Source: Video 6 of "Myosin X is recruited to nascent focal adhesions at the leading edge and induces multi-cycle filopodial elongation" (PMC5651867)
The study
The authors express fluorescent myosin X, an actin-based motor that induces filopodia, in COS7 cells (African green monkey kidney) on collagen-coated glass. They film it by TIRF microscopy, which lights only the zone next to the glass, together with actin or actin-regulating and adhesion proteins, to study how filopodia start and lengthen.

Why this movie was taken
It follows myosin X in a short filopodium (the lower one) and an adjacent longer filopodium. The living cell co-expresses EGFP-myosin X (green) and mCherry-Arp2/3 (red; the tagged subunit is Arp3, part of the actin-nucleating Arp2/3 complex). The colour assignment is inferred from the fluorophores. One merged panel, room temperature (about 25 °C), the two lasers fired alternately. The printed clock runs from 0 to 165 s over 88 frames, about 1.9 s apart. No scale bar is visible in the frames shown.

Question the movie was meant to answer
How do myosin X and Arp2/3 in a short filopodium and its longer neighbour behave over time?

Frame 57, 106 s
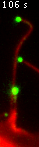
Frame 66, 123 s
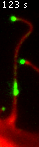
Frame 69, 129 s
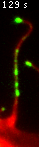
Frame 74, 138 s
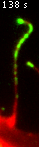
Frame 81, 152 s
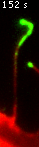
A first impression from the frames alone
A whole tip cluster of myosin X leaves the retracting short filopodium and walks to the neighbouring tip. Seen: for about two minutes the cluster slips cellward and sheds only rearward tails. The two shafts below it become indistinguishable by about 114 s. From 121 s nearly the whole cluster streams outward along the long shaft, the track empties behind it, and the dense front joins the long cap by about 142 s. Known: myosin X walks toward barbed ends. Inference: joining the bundles gave trapped motors a continuing track, so a failing filopodium can hand its motors to a neighbour instead of returning them to the cell. The near all-or-none release and the delay of several seconds after the shafts close are unexplained. It is one event.

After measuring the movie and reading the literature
Motors reach neighbour's tip after two filopodia merge
In the one merger filmed here, nearly all the motor proteins parked at a short cell projection's tip ran outward to the longer neighbour's tip after the two joined, as the paper's own text, figure and video legend already report.

The event is real, it is one merger, and it is the result this movie was published to show.

What cannot be tested should come first. Actin and membrane are unlabelled, motors are not photoactivated, and the green channel is clipped, so neither the track nor the number of motors transferred is measured directly.

What is seen: for two minutes the bright myosin X cap of the short filopodium creeps toward the cell at about 0.12 px/s, shedding only cellward tails. The gap between the two shafts closes from the base upward. Both shafts are resolved in red up to about 110 s and have become one narrow shaft by 118 s. At 119-121 s the cap begins to stream outward. Its front covers the shaft at 4.4-4.6 px/s at three thresholds, about 450 nm/s on an approximate scale. The old cap site empties to about 1% of its signal, with no average rise at the base that would suggest supply from the cell. The red step that marks the short tip does not travel outward. Drift and lighting changes are not supported.

The best explanation is that parked motors gained a continuing track on the longer bundle and walked to its tip. Against a simple version, the front is faster than the paper's mean of 237 nm/s, and individual streaks could not be timed. The claimed delay of several seconds shrinks to about 1-3 s if full closure is the starting point.

The source paper already says this. Its Results, Fig. 6A kymograph, velocity plot (47 movements) and Video 6 legend describe fusion followed by fast movement of nearly all myosin X to the longer tip, and the Discussion infers walking on existing bundles. 'Hand-over from a failing filopodium' rewords that and adds the slow slip. None of the five other movies shows a merger in sampled frames.

One detail is plotted but not discussed. The long tip grew at about 0.5 px/s until it reversed at 120 s (range 119.0-120.5), with release and before the dense front arrived. A third, unjoined filopodium pulled back at 123-125 s. So here the tip was already retracting when the motors came. Whether merger, a tug at the cell edge or chance caused this cannot be decided from one event; timing tip reversal against closure across many mergers would decide it.

Verdict: confirmed, sensibly interpreted, already in the source.

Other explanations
1. The short tip itself grows along the long shaft. Against: no outward red step; front about nine times faster than extension. Would need a membrane or actin label to exclude. About 3%.
2. New motors arrive from the cell while old ones detach. Against: no average rise at the base during release. Not excluded for a minor share, since clipping hides quantity and one base maximum reached 55 in frames 69-72. About 4%.
3. Diffusion after release. Against: the trailing 10% point also moves outward, s=18 at 129 s to s=57 at 140 s. About 2%.
4. A shared cell-edge or tension event as trigger, closure only permissive. For: long tip reverses at 120 s; an unjoined third tip jumps from x=21.9 to 27.7 at 123-125 s; the shaft near the junction shifts 1-2 px. Against: one coincidence; the third tip had stalled beside the long shaft and could have snapped off. About 15% as a contributing trigger; it does not compete with the walk.
5. Drift, focus, splicing: not supported. About 1%.

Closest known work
Nearest: PMC5651867, the source, opened: same event, same explanation. Nothing in the finding is left as new beyond the slow slip before merger and the closure-to-release timing, both readable from its Fig. 6A and Video 6.
PMC11527427 (opened passages): tips can hold more Myo10 than actin sites; puncta in retracting filopodia return to the cell with little loss. Same: crowded tips, retracting puncta. Differs: no merger transfer in passages read.
PMC5077179 (opened passages): diffusion plus directed runs in filopodia; no merger found.
PMC5346999 (opened by keyword only): hits in references only; title reports processive movement on filopodia.
PMC2817954: tried, not available.

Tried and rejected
Counting transferred motors: saturated green. Front fits at thresholds 130 and 170: tracker loses the front. Individual streak speed by shift correlation: no clear peak. Red-step tracker: fails at 91-102 s and 125 s in the first version and 89-104 s in the second. Fixed-window tip and mid-shaft sums: contaminated by the third filopodium at about 99-123 s. Delay of several seconds after closure: depends on the closure criterion. Third-tip red brightening as a focus change: body and background flat. Repeats in five other movies: none in sampled frames. Searches for merging filopodia and motor transfer: only the source matched directly.

